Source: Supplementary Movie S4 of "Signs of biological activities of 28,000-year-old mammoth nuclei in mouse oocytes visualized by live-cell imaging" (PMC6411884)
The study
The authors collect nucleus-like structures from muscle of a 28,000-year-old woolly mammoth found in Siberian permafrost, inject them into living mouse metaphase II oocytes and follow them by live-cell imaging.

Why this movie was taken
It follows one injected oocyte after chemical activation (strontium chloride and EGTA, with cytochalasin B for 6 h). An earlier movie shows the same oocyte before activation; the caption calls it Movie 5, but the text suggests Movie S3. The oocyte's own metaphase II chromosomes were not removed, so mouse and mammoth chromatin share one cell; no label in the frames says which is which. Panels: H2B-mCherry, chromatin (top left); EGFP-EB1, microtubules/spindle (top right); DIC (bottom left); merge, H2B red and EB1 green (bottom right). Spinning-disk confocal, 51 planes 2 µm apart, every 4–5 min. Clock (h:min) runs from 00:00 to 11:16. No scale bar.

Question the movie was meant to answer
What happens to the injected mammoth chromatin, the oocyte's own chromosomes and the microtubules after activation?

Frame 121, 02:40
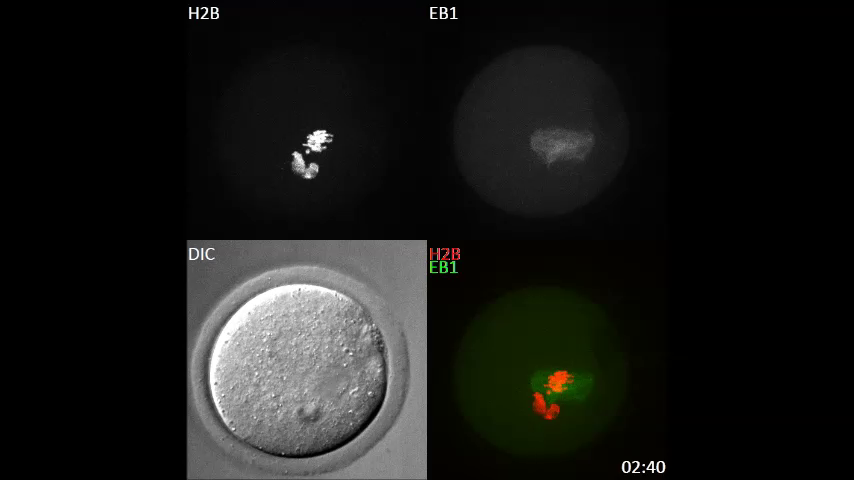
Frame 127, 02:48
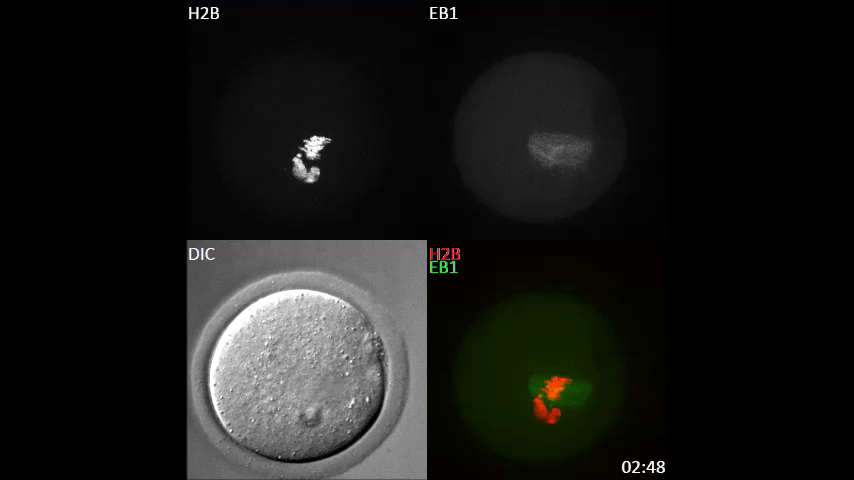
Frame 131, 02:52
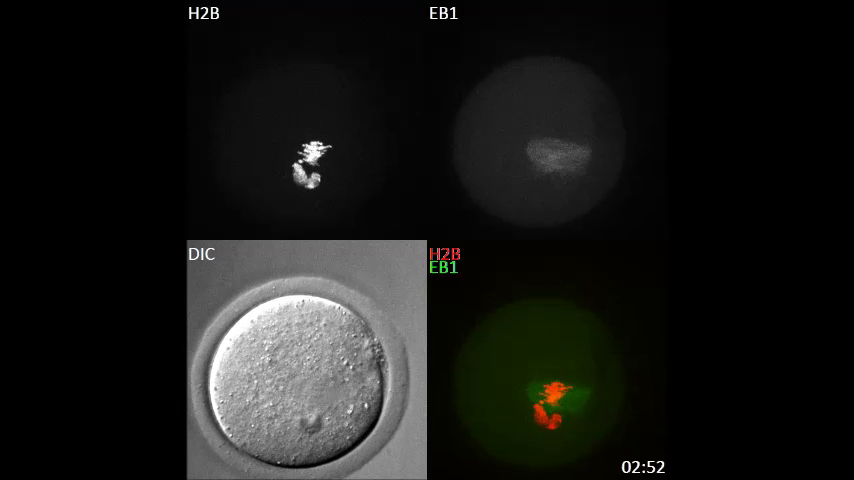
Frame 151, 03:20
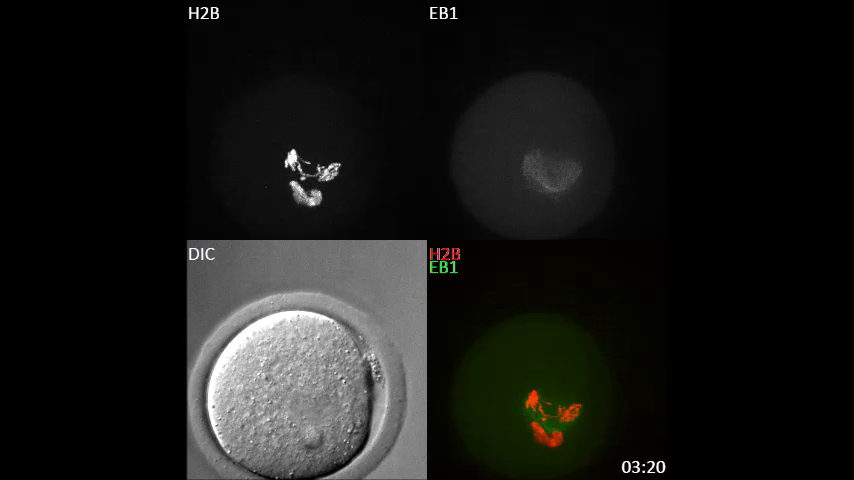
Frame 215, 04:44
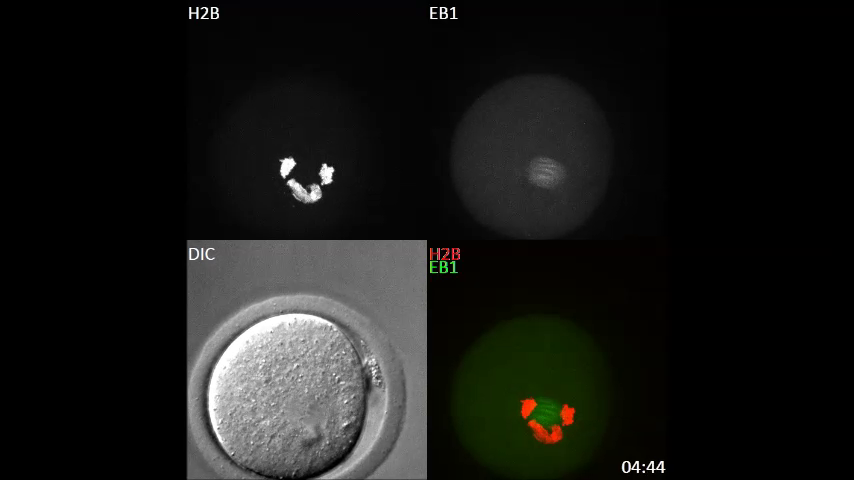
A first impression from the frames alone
A small chromatin dot is left in the midzone, then stretches and is gathered into one mouse chromosome set in telophase. Seen: after the sets part, a compact dot remains between them beside the mass (03:32-03:52), elongates near the inner set (around 04:08-04:16) and is gone as a separate body by about 04:28. Inference: if this is the detached mammoth fragment, a small piece of 28,000-year-old chromatin joined a mouse genome before envelope formation, a window in which chromosomes are known to be bundled into one nucleus. Stretching suggests pulling from one end, by microtubules or a chromatin link. Its late, one-sided movement differs from the normal sets, which had already parted.

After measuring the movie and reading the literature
Mammoth chromatin speck joins a mouse chromosome set
In one injected mouse oocyte, a speck of chromatin that probably broke off the mammoth material is gathered into one of the two mouse chromosome sets shortly before nuclei form, and the source paper already reports and illustrates this same event.

This is one dot in one oocyte. Two tests that would settle its identity, species-specific labelling and depth tracking, cannot be run on this file. Automatic tracking through the crowded interval was run and failed, jumping to a mouse chromosome arm. What follows rests on segmented measurements on either side of that interval and on close-ups within it.

After the mouse chromosome sets part, a compact dot stays beside the mammoth mass from 03:24 to 03:56. It then lengthens to an aspect ratio above 2 at 04:12-04:16, at all three thresholds tried, while its gap to the inner set falls from about 12 to 5 pixels. At 04:20 it touches that set, and by 04:28-04:32 it cannot be told apart from it. The first reader's observation is confirmed. Part of the approach is the set spreading toward the dot. The dot was also elongated at 02:08-02:16, so stretching alone does not show pulling into the set, and its signal drops somewhat before it joins.

Is it mammoth? Before activation, a bud leaves the mammoth mass as microtubules form beside it. After activation, a dot beside the mass moves to the mouse spindle and stays a distinct spot at every timepoint until 03:04. Chromosomes hide it at 03:08-03:12. One dot is then back in nearly the same place with a similar share of H2B signal. But mouse strands end on or beside it at 03:16-03:20, and another oocyte shows a mouse laggard rejoining its set. I put the mammoth reading at about 80%. Final enclosure is inferred: the sets are saturated, and a bright patch in that pronucleus is no stronger than in its sister near 07:08, becomes distinct only later, and lies where the mass tip touches. The cause of the movement is untested.

Capture is seen in 1 of 4 mammoth oocytes shown after activation. The paper's own table lists it in 1 of 24 analysed.

The event is in the source paper: the text says mammoth chromosomes were 'apparently incorporated into mouse pronuclei', Fig. 3h has arrows on this dot including at 04:20, and the Movie S4 caption and Table S9 say a piece entered the pronucleus. One-sided movement of foreign chromatin at anaphase II in mouse eggs was already known from DNA beads and sperm chromatin (PMC2664963). What is left as new is only the merge time, the brief stretch, and contact with the mouse spindle at about 02:00-02:20, earlier than the caption's capture time. The observation stands; the reading is probable and not new.

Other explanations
1) The dot after 03:16 is a piece or chromatid of mouse origin, about 15%. For: it is hidden at 03:08-03:12; at 03:16-03:20 mouse strands end on or beside it; its signal lies in the chromatid-to-chromosome range (about 70,000/20 per chromosome, clipped); in S2 mammoth a late mouse laggard rejoins its set. Against: same place and brightness before and after, and the trailing strands retract without it. 2) Overlap in projection, never joined, about 7% (can overlap with others). For: no depth data. Against: it does not reappear while the set moves and swells, apart from an ambiguous patch. 3) Gathering by a chromatin tether or telophase bundling, as against microtubules: equally open, not separable here. 4) Artefact of compression or repeated frames: excluded, as the dot lasts over many real timepoints.

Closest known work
PMC6411884 (source, opened): same cell, dot, event and reading; left over are only the merge time (04:20-04:28), the short stretch and first contact with the mouse spindle at about 02:00-02:20. PMC2664963 (Deng 2009, opened in passages): in mouse eggs, injected DNA beads or sperm chromatin without kinetochore fibres move to one pole at anaphase II; same one-sided movement of foreign chromatin, but on its own spindle, at anaphase onset, and dynein-dependent for beads. PMC10307639 (not opened, abstract opening): acentric fragments cluster and go to one daughter in mitosis. PMC11288632 (not opened, abstract opening): sperm contents captured by the meiotic spindle in C. elegans after protein depletion.

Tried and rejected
Automatic tracking through 02:20-03:20: failed, followed a chromosome arm; identity there rests on close-ups. Fixed-threshold objects: the dot merges with neighbours over the same span. Signal gain in the inner set: saturated. Patch in the pronucleus as proof of enclosure: from 08:16 it measures 1.36-1.65 in sampled frames against at most 1.3 in the other pronucleus, but at 06:56-07:16, nearest the paper's 07:08 arrow, it is 1.17-1.25, no higher than the other (1.20-1.25), and the mass tip touches that spot. Microtubule link: none resolved; the EB1 panel in a check used a wrong offset and was discarded.

